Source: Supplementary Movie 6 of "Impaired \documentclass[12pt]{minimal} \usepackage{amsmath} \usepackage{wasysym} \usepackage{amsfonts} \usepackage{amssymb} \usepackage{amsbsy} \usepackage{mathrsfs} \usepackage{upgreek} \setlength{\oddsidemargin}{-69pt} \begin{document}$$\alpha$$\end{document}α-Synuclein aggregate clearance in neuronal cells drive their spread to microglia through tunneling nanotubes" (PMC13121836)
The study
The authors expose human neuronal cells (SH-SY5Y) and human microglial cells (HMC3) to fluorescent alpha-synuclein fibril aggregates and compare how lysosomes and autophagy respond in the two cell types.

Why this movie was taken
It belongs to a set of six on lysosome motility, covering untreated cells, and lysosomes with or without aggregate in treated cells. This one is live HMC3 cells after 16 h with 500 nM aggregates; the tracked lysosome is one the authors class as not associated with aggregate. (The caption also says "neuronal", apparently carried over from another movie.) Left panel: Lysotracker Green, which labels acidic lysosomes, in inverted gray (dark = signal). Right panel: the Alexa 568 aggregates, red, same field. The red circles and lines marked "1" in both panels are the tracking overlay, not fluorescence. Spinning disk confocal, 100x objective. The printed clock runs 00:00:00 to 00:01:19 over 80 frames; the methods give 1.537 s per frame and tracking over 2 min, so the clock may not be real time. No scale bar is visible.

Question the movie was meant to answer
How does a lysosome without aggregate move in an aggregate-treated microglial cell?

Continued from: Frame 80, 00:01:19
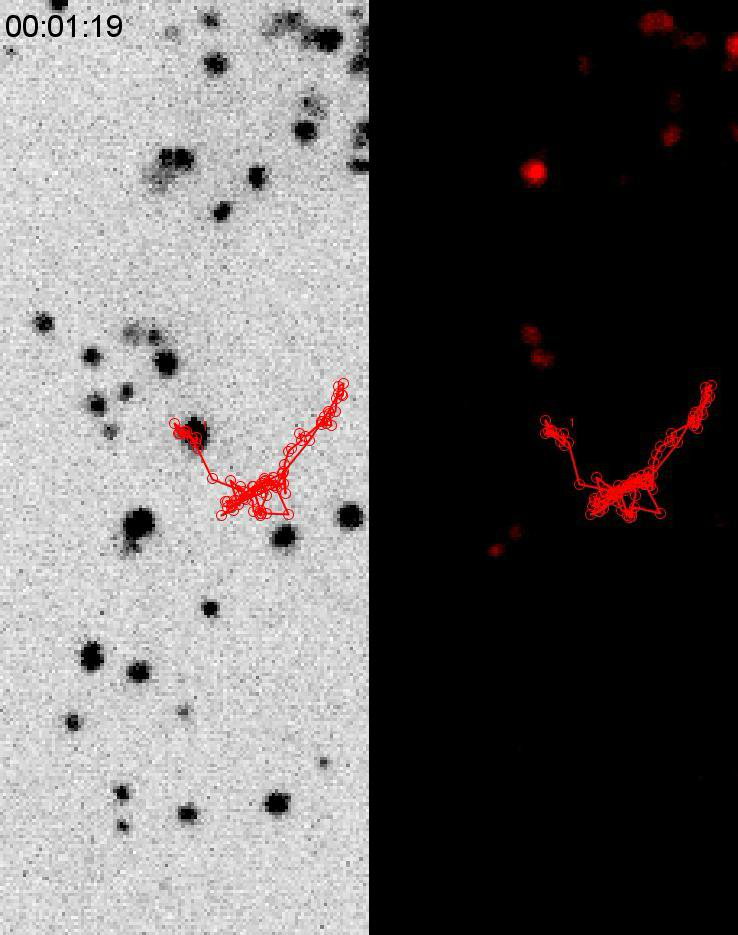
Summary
HMC3 microglia probably take α-synuclein fibrils into acidic lysosomes, which motors then move along microtubules (known from other cells; neither is labelled here). At 00:00:00, aggregate is unevenly distributed: many lysosomes in one region carry it, while the tracked one and most around it show none. Until about 00:00:38, the tracked lysosome shuttles over a zone two to three diameters long, with short runs, stalls and reversals, mostly along one diagonal. From 00:00:41 to 00:00:56 it advances stepwise to between five and six diameters from its start. It retraces that route between 00:01:00 and 00:01:04, breaks out from the other end of the diagonal, roughly at right angles to the first excursion, at 00:01:10, and dwells there with a weak reversal by 00:01:19. It stays strongly acidic, without detectable aggregate. Neighbours move independently and the field does not drift, which favours motors over flow. Other lysosomes, some carrying aggregate, make faster runs or dock briefly and part. Losses of aggregate signal within a frame were probably focus changes: microglia elsewhere clear internalised fibrils with a half-life of about 6 h (PMC12758206).

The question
An aggregate-free lysosome in this treated cell moves intermittently and in both directions: local shuttling, pauses and occasional excursions, one retraced. It ends under three diameters from its start despite a path, jitter included, of more than thirty. The tracks at 00:00:27, 00:00:44, 00:01:04 and 00:01:19 show this clearly. The movie answers the descriptive question, but only partly answers what exposure does. In the companion movies, again one lysosome each, an untreated HMC3 lysosome also shuttles along a diagonal and then breaks out, spanning about twelve of its diameters against six to seven here, while an aggregate-bearing one stays within about three to four. Repeated shuttling therefore does not require fibrils, but single organelles cannot show whether exposure slows transport, and aggregate-free neighbours here ran farther and faster. The missing scale and uncertain clock prevent absolute speeds. Aggregate under the tracking mark or below the display threshold remains possible, small changes in acidity would be hidden because the Lysotracker display is saturated, and without cell landmarks inward and outward are unknown. A lysosome without aggregate may never have received any, or may already have cleared it.

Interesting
First, the excursion leaves and re-enters the diagonal at the same bend (00:00:41 to 00:01:04), and backing up often precedes new runs. Microtubule crossings could act as switching points where opposing motors resolve; in other cells, endolysosomes pass, pause, switch or reverse at such crossings (PMC5482975). I am moderately sure of the route, less of the cause. Imaging labelled microtubules at higher frame rate, with dynein or kinesin inhibited, would test it.

Second, lysosomes repeatedly meet and separate without visibly pooling aggregate; the large lysosome and its faint-cargo partner sometimes move together (00:00:56), sometimes not (00:01:10). Flexible tethers could limit cargo spread. Separation is fairly sure; tethering and absence of exchange are not. Membrane and content-mixing reporters would test both.

Third, bright aggregate often lies with the paler member of a pair (00:00:53 to 00:01:13), and across the movie the brighter aggregates tend to overlie weaker Lysotracker signal than dim ones do. Aggregate might impair acidification, or merely fill the lumen. Confidence is low: the trend is weak and comes from a few organelles seen repeatedly, focus varies, the channels were probably exposed one after the other, counterexamples exist, and the host was uncertain by 00:01:19. Ratiometric pH imaging with a lysosomal membrane marker, in z-stacks, would decide.

